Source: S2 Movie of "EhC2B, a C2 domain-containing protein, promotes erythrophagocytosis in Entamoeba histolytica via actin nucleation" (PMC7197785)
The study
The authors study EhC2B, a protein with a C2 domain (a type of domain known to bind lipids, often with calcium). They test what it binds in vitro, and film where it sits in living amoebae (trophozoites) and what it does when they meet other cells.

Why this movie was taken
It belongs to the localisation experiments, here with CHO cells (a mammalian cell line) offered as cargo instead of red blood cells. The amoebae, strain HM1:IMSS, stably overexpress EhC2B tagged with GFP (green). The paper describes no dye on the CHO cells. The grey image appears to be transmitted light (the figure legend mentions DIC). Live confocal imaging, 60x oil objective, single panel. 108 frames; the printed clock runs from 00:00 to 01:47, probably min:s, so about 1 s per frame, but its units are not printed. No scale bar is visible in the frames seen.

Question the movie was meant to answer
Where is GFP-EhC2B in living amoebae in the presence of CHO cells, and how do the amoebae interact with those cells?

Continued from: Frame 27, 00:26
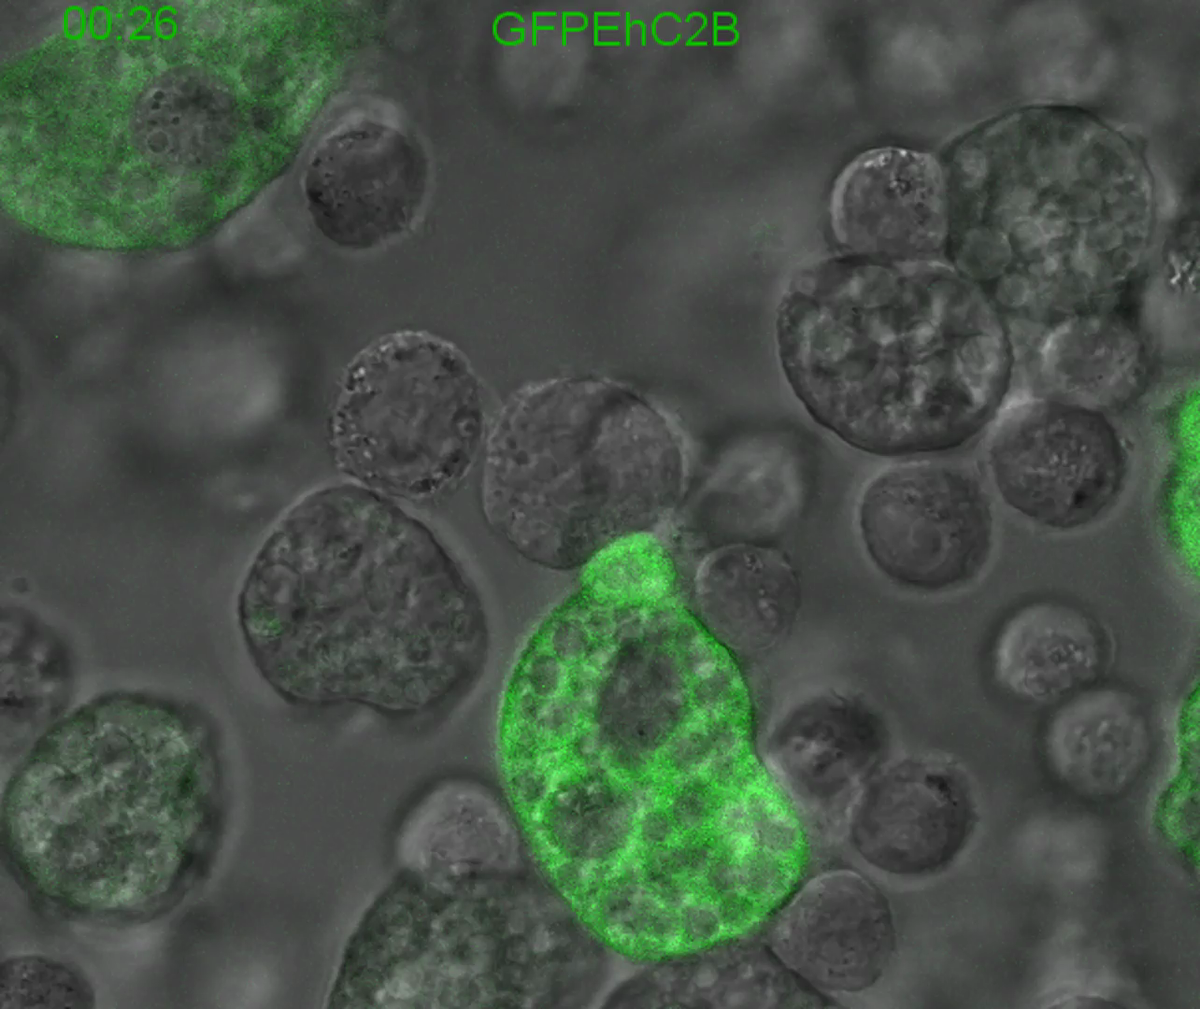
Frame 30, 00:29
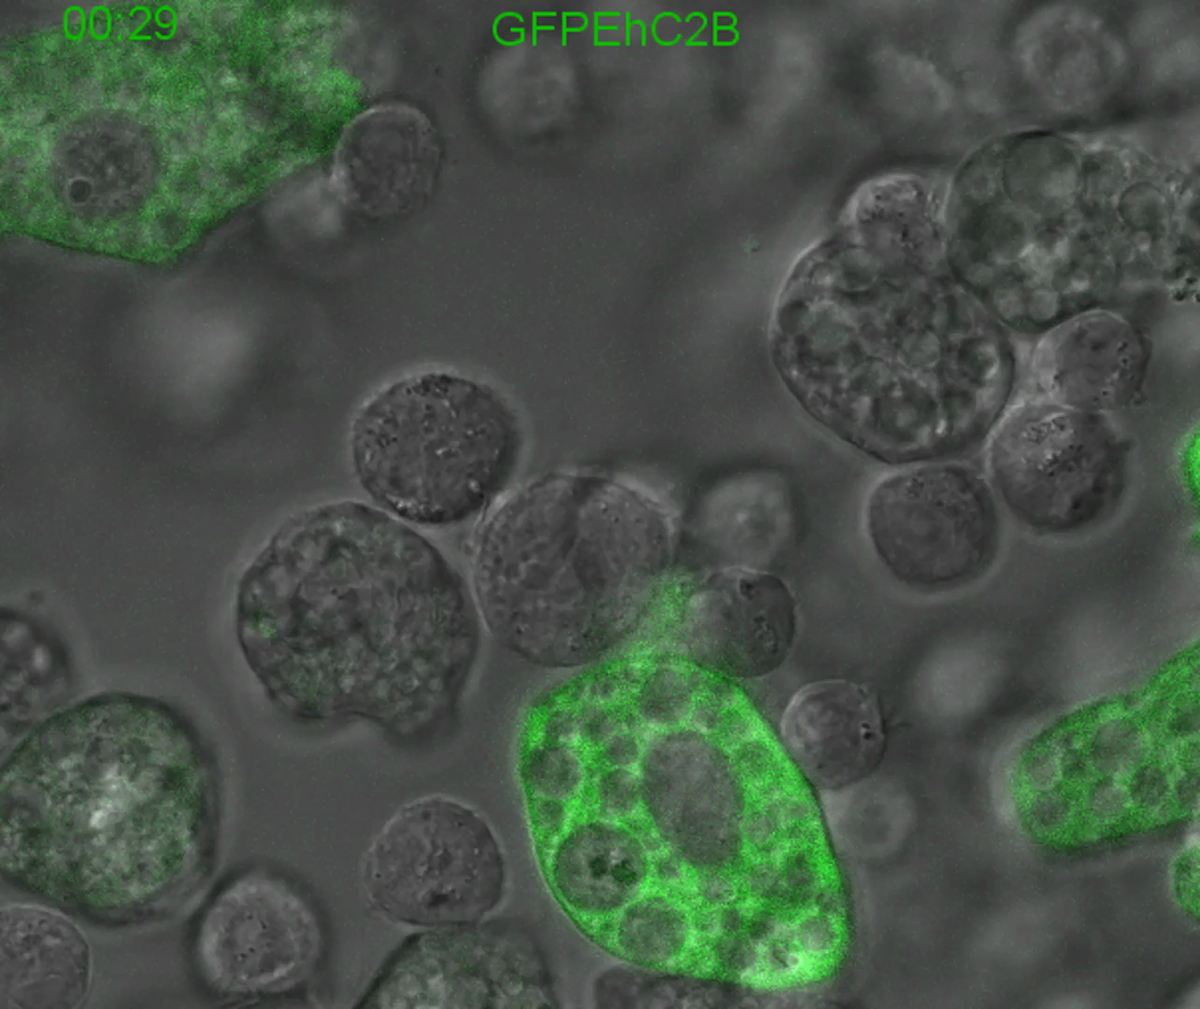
The central trophozoite crawls on but remains attached near its feeding site, stretching its rear into a trailing strand. The knob narrows at 00:27, and by 00:29 a blurred, GFP-EhC2B-containing stalk reaches between the large round neighbour and a small CHO-like cell. That small cell came from the cluster the amoeba has been crawling past, so it is not the one bitten at the start. The protrusion that I called gone at 00:25 may have only left focus. The large neighbour, the probable CHO cell the cap touched at 00:16, shifts the same way, so adhesion may be towing it. The stalk fits a uroid held by cell contact, not a new cup, since no cargo is enclosed.

The oval body stays about the same size. The lower vacuole shows dark granules inside a sharp, thin-rimmed outline; this rim is no brighter than other cytoplasm squeezed between vacuoles.

GFP-EhC2B also concentrates in the advancing tip by 00:28, and in the wrinkled end of the moderately expressing amoeba beside a CHO-like cell, so enrichment is not exclusive to cups.

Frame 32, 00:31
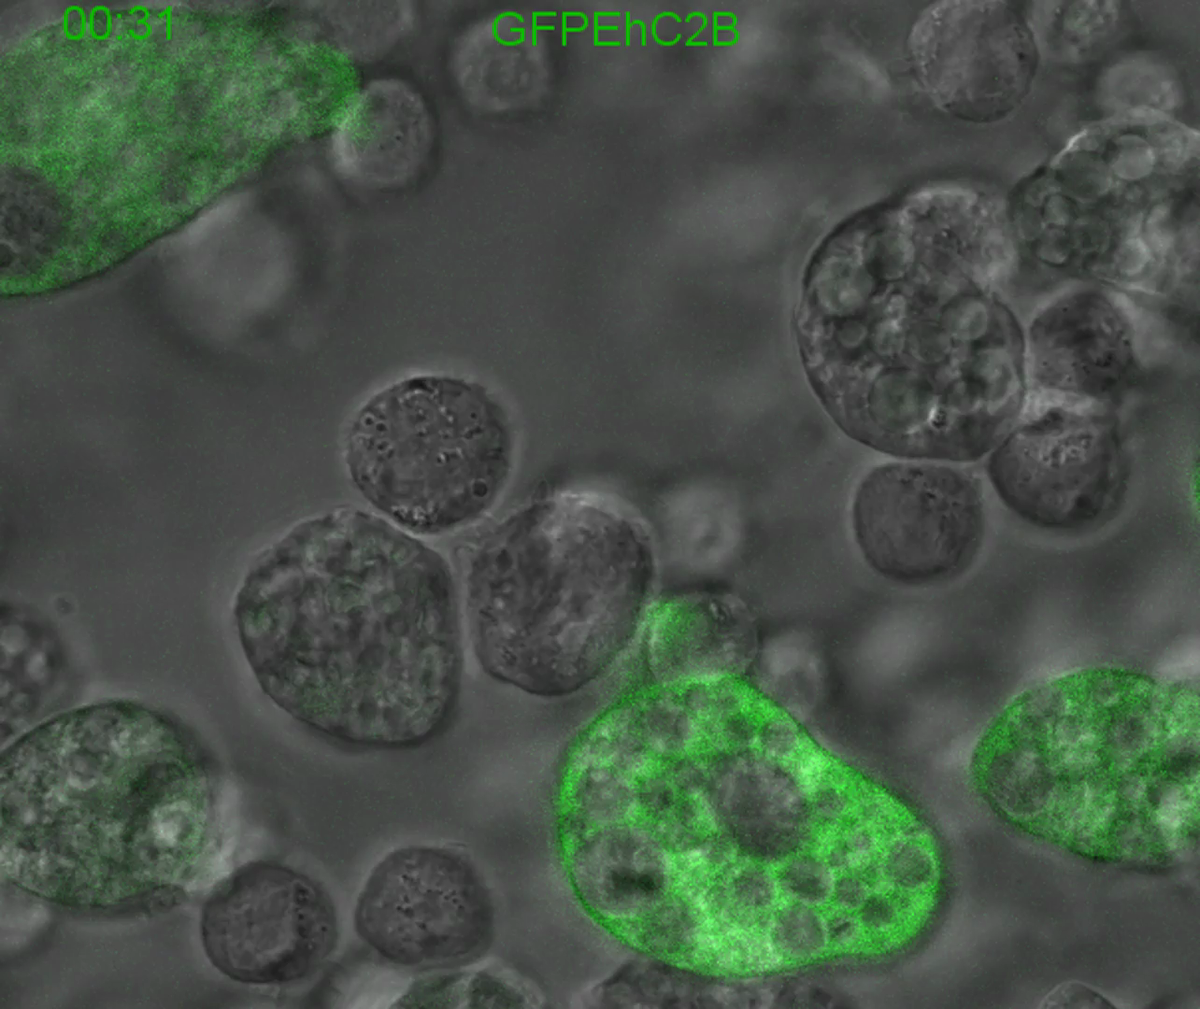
The central trophozoite keeps crawling away while its rear still grips the small CHO-like cell from the cluster. Its front swells into a broad lobe that vacuoles soon fill, as expected if pressure-driven cytoplasm follows the leading edge. Behind, the diffuse stalk gathers into a patch rich in GFP-EhC2B, bright against the small cell by 00:30 and dome-shaped over part of it by 00:31. The small cell shifts against the amoeba's direction of travel, so it is not simply towed. The patch could be a first bite at this cell or the tail draped over it; no enclosed cargo decides between them.

The oval body becomes rounder and shorter, probably as the cell around it changes shape; a tilt or focus change could also explain it. In the lower vacuole the dark granules rearrange, supporting loose contents.

The moderately expressing amoeba also moves off while its tapered, GFP-EhC2B-bright tip stays on a CHO-like cell and overlaps its edge by 00:31. Adhesive rear contact may therefore account for enrichment in both amoebae.

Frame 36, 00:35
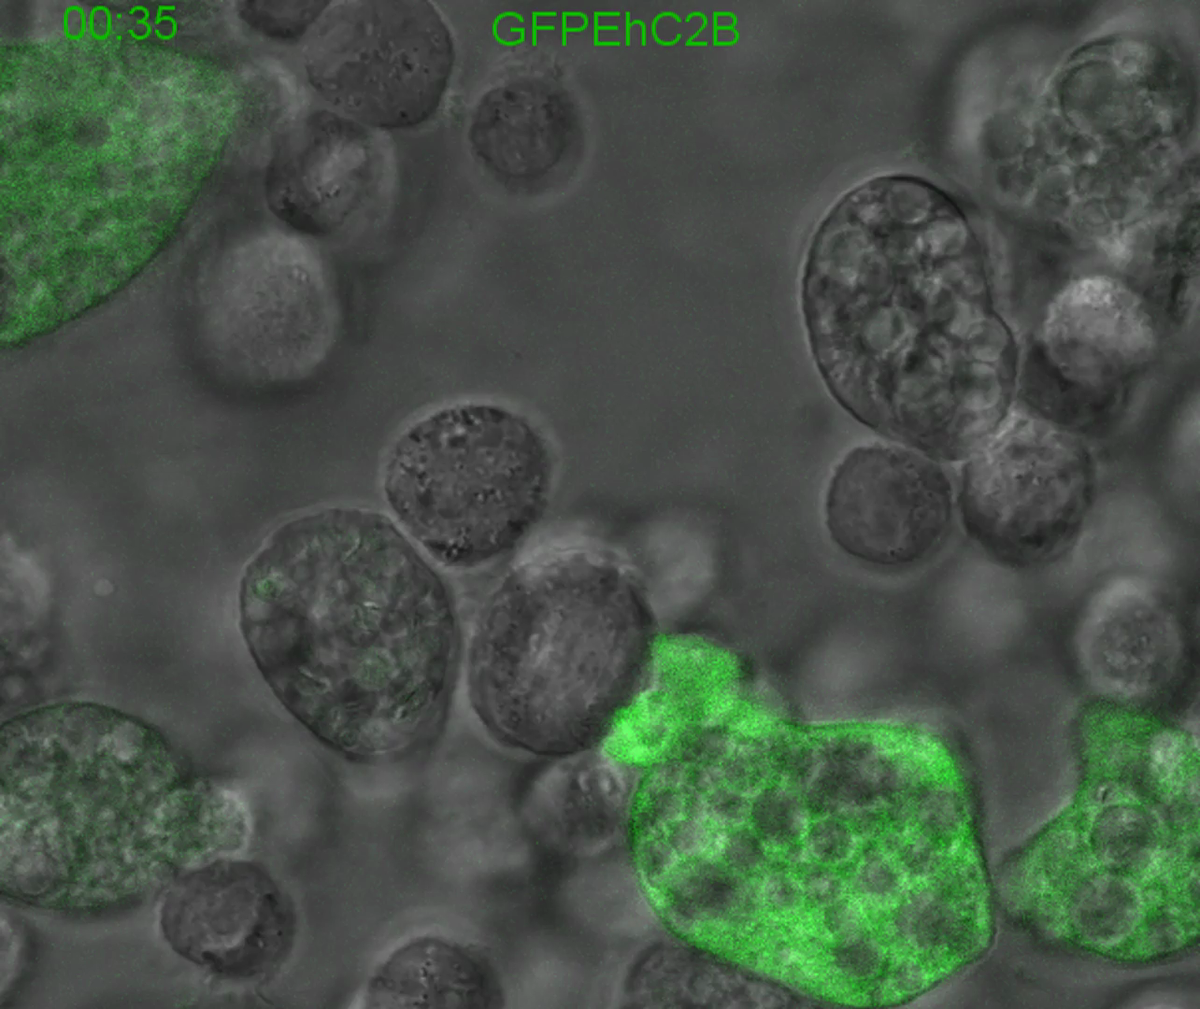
The central trophozoite gathers its rear into a compact, vacuole-free projection instead of letting its trailing strand break. The patch on the small cell thickens and joins the body by 00:33, then sharpens into two lobes by 00:35, the lower one pressed against the large neighbour. GFP-EhC2B is bright throughout both, as expected from dense or folded cytoplasm in a contracting uroid. A small dark hollow in the lower lobe is too small to be a whole cell and could be a fold or a nibble. The small cell is no longer visible there, but no cell-sized compartment replaces it, so it is probably hidden or out of focus rather than swallowed.

The opposite end elongates at 00:34, then squares off with a bright, vacuole-poor corner, probably a new pseudopod. The oval body blurs, apparently through a focus shift rather than digestion.

The moderately expressing amoeba's tapered tip withdraws and its CHO-like partner remains whole, favouring transient rear adhesion over a bite there.

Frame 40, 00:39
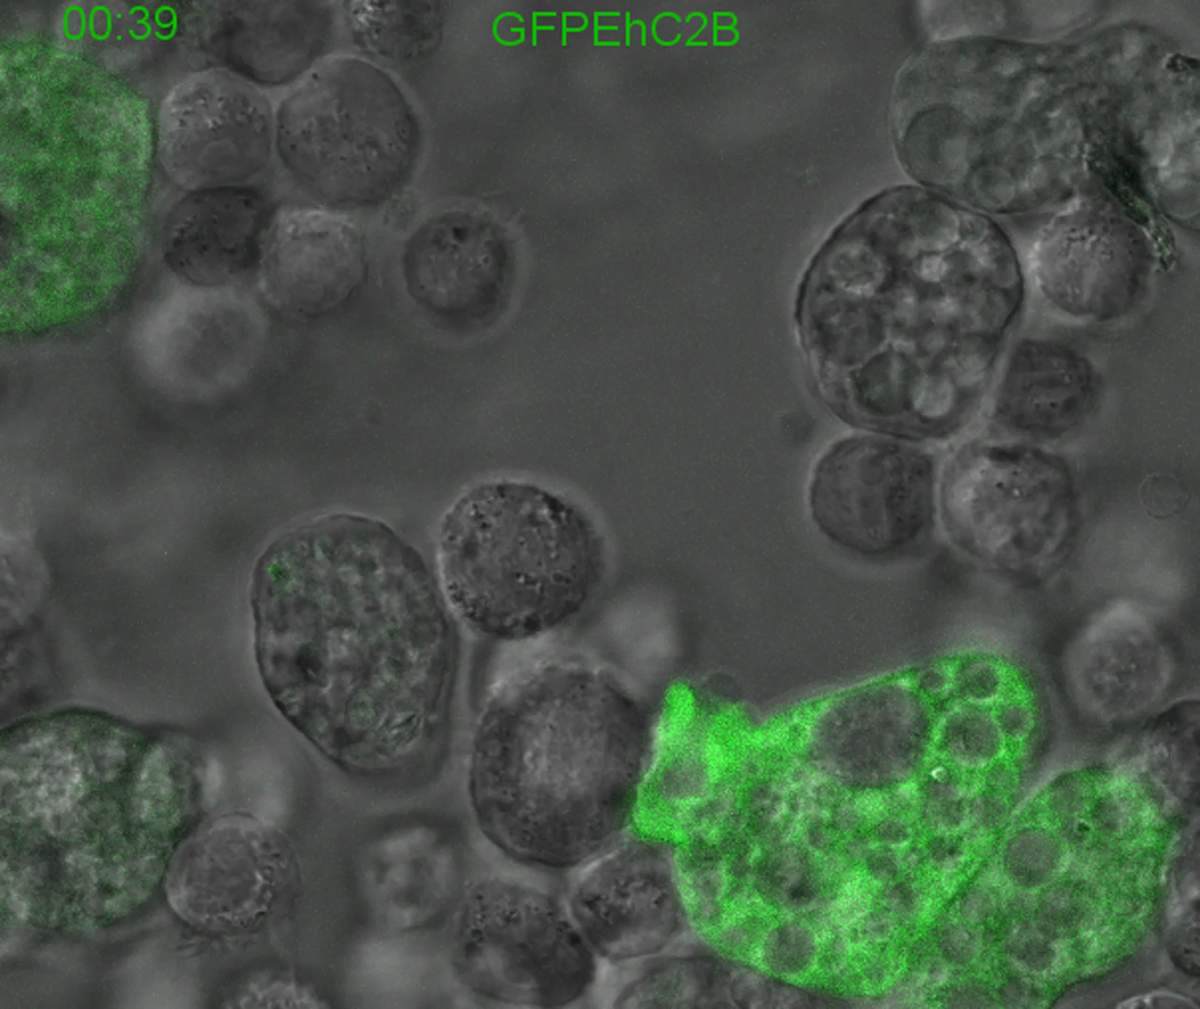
The central trophozoite reshapes its rear contact into what may be a second small cup. The two lobes fuse into a broad GFP-EhC2B-rich projection by 00:36. A dimmer centre with a bright border appears at 00:37, and by 00:39 the free end has split into two prongs with a faint, round, GFP-free body in or near the gap. That could be prey, but a bleb or folds in a contracting uroid would look similar, and nothing is clearly enclosed. The projection is about 1.3 times brighter than the brightest cytoplasm elsewhere, as much as the first cup's arms. The large neighbour shifts with it, supporting continued adhesion.

The oval body sharpens again at 00:36, still granular and similar in size, confirming that its earlier blur was focus. It has no distinct GFP-EhC2B rim; if it is the phagosome, the protein has not stayed on it.

The bright corner loses its prominence, and by 00:39 a lobe packed with round vacuoles extends there; their bright outlines are probably squeezed cytoplasm. A second GFP-positive amoeba presses along its flank without either forming a cup, so broad contact alone does not concentrate GFP-EhC2B.

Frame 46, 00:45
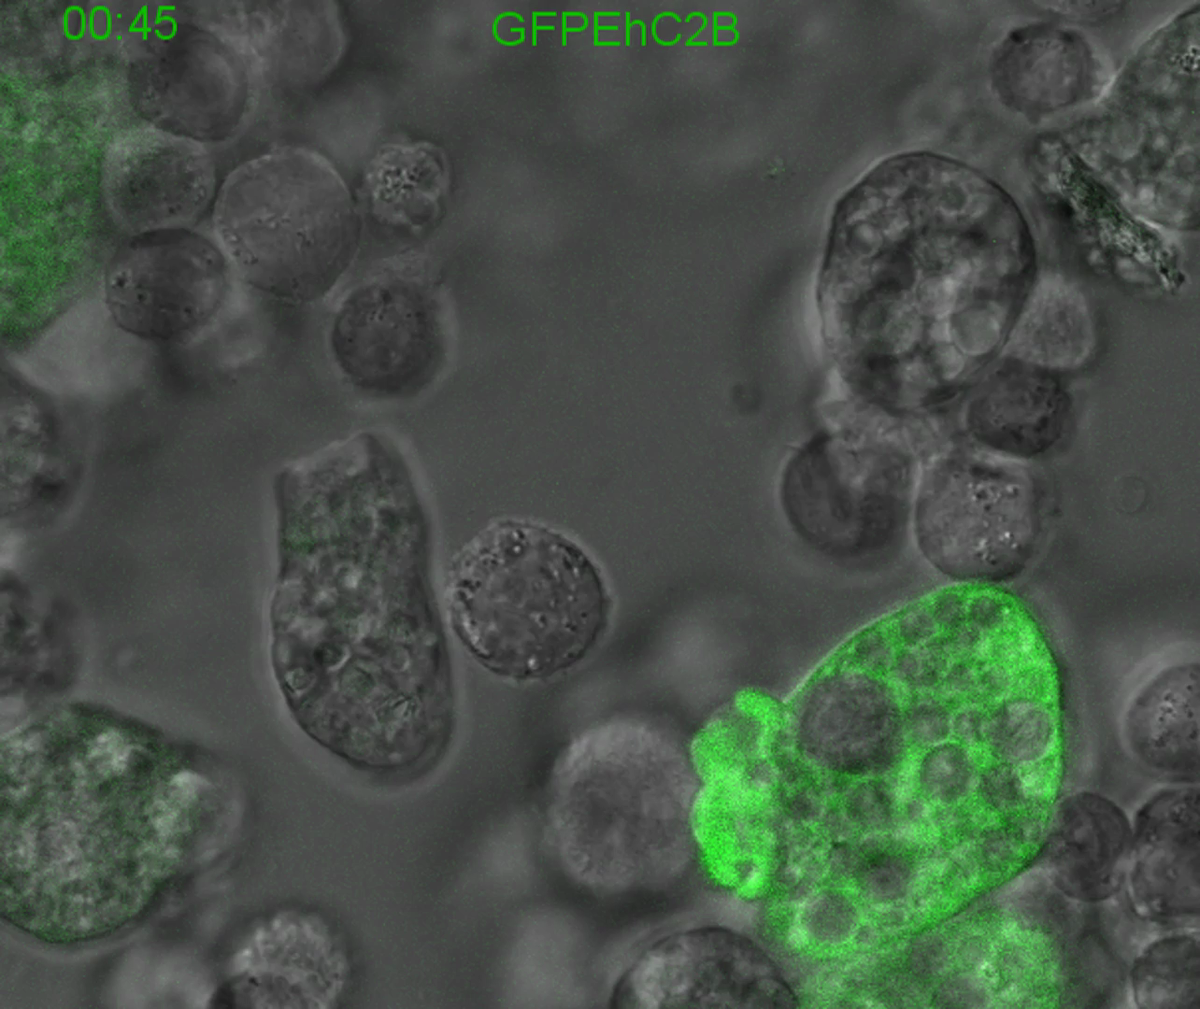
The central trophozoite's rear now looks like a contracting uroid rather than a second cup, correcting my 00:39 suggestion. The two-pronged projection becomes broad by 00:41, crumples into short spikes by 00:44 and condenses into a knobbly cap by 00:45, with no cargo enclosed. Actomyosin contraction probably folds surplus membrane there, so crowded membrane and dense cytoplasm could explain the strong GFP-EhC2B without cup-specific recruitment. The large neighbour shifts the same way, consistent with towing, but stays whole as it blurs out of focus.

Cytoplasm meanwhile drives the front forward. A vacuole-containing side bulge appears at 00:42 and merges into a smooth, rounded front that reaches a CHO-like cell by 00:45; GFP-EhC2B brightens along the adjoining flank, yet no cup forms. The compartment rounds up, still granular and without a distinct GFP rim.

The dim amoeba nearby elongates and extends a clear, granule-poor pseudopod. It shows no obvious GFP-EhC2B enrichment, though its expression may be too low to reveal any.

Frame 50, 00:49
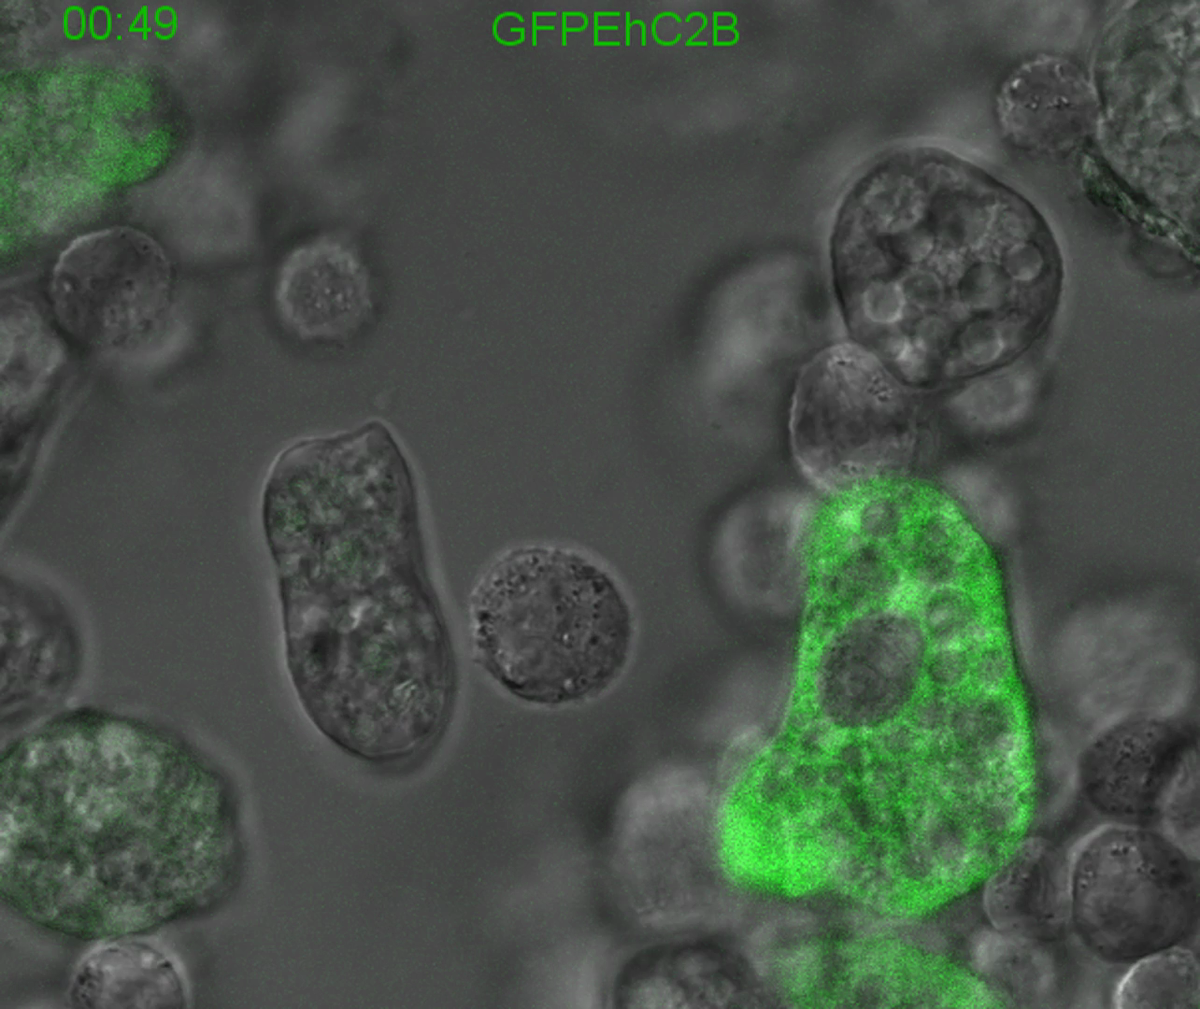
The central trophozoite pushes its front into the CHO-like cluster while its rear folds smooth out. By 00:47 the body has stretched into a blunt cone, and vacuoles follow almost to the tip, as expected if cytoplasm is flowing forward under pressure. The cells it meets shift or lose focus; by 00:49 the front abuts another, but no cup arms rise and no new compartment appears, so these contacts look like pushing rather than feeding.

The knobbly cap loses its clefts from 00:46 and becomes a smooth lobe broadly joined to the body. GFP-EhC2B stays about 1.4 times the brightest cytoplasm elsewhere, unchanged from the folded state, which weakens my explanation of folded surface membrane. Dense, vacuole-free cytoplasm now fits better, though persistent recruitment or fine, unresolved folds remain possible. The large neighbour keeps moving with the rear, farther than a free round cell nearby, which supports towing.

The oval body tilts along the lengthening cell, so it is probably soft and squeezed by the surrounding cytoplasm. It remains granular, without visible shrinkage or a distinct GFP-EhC2B rim.

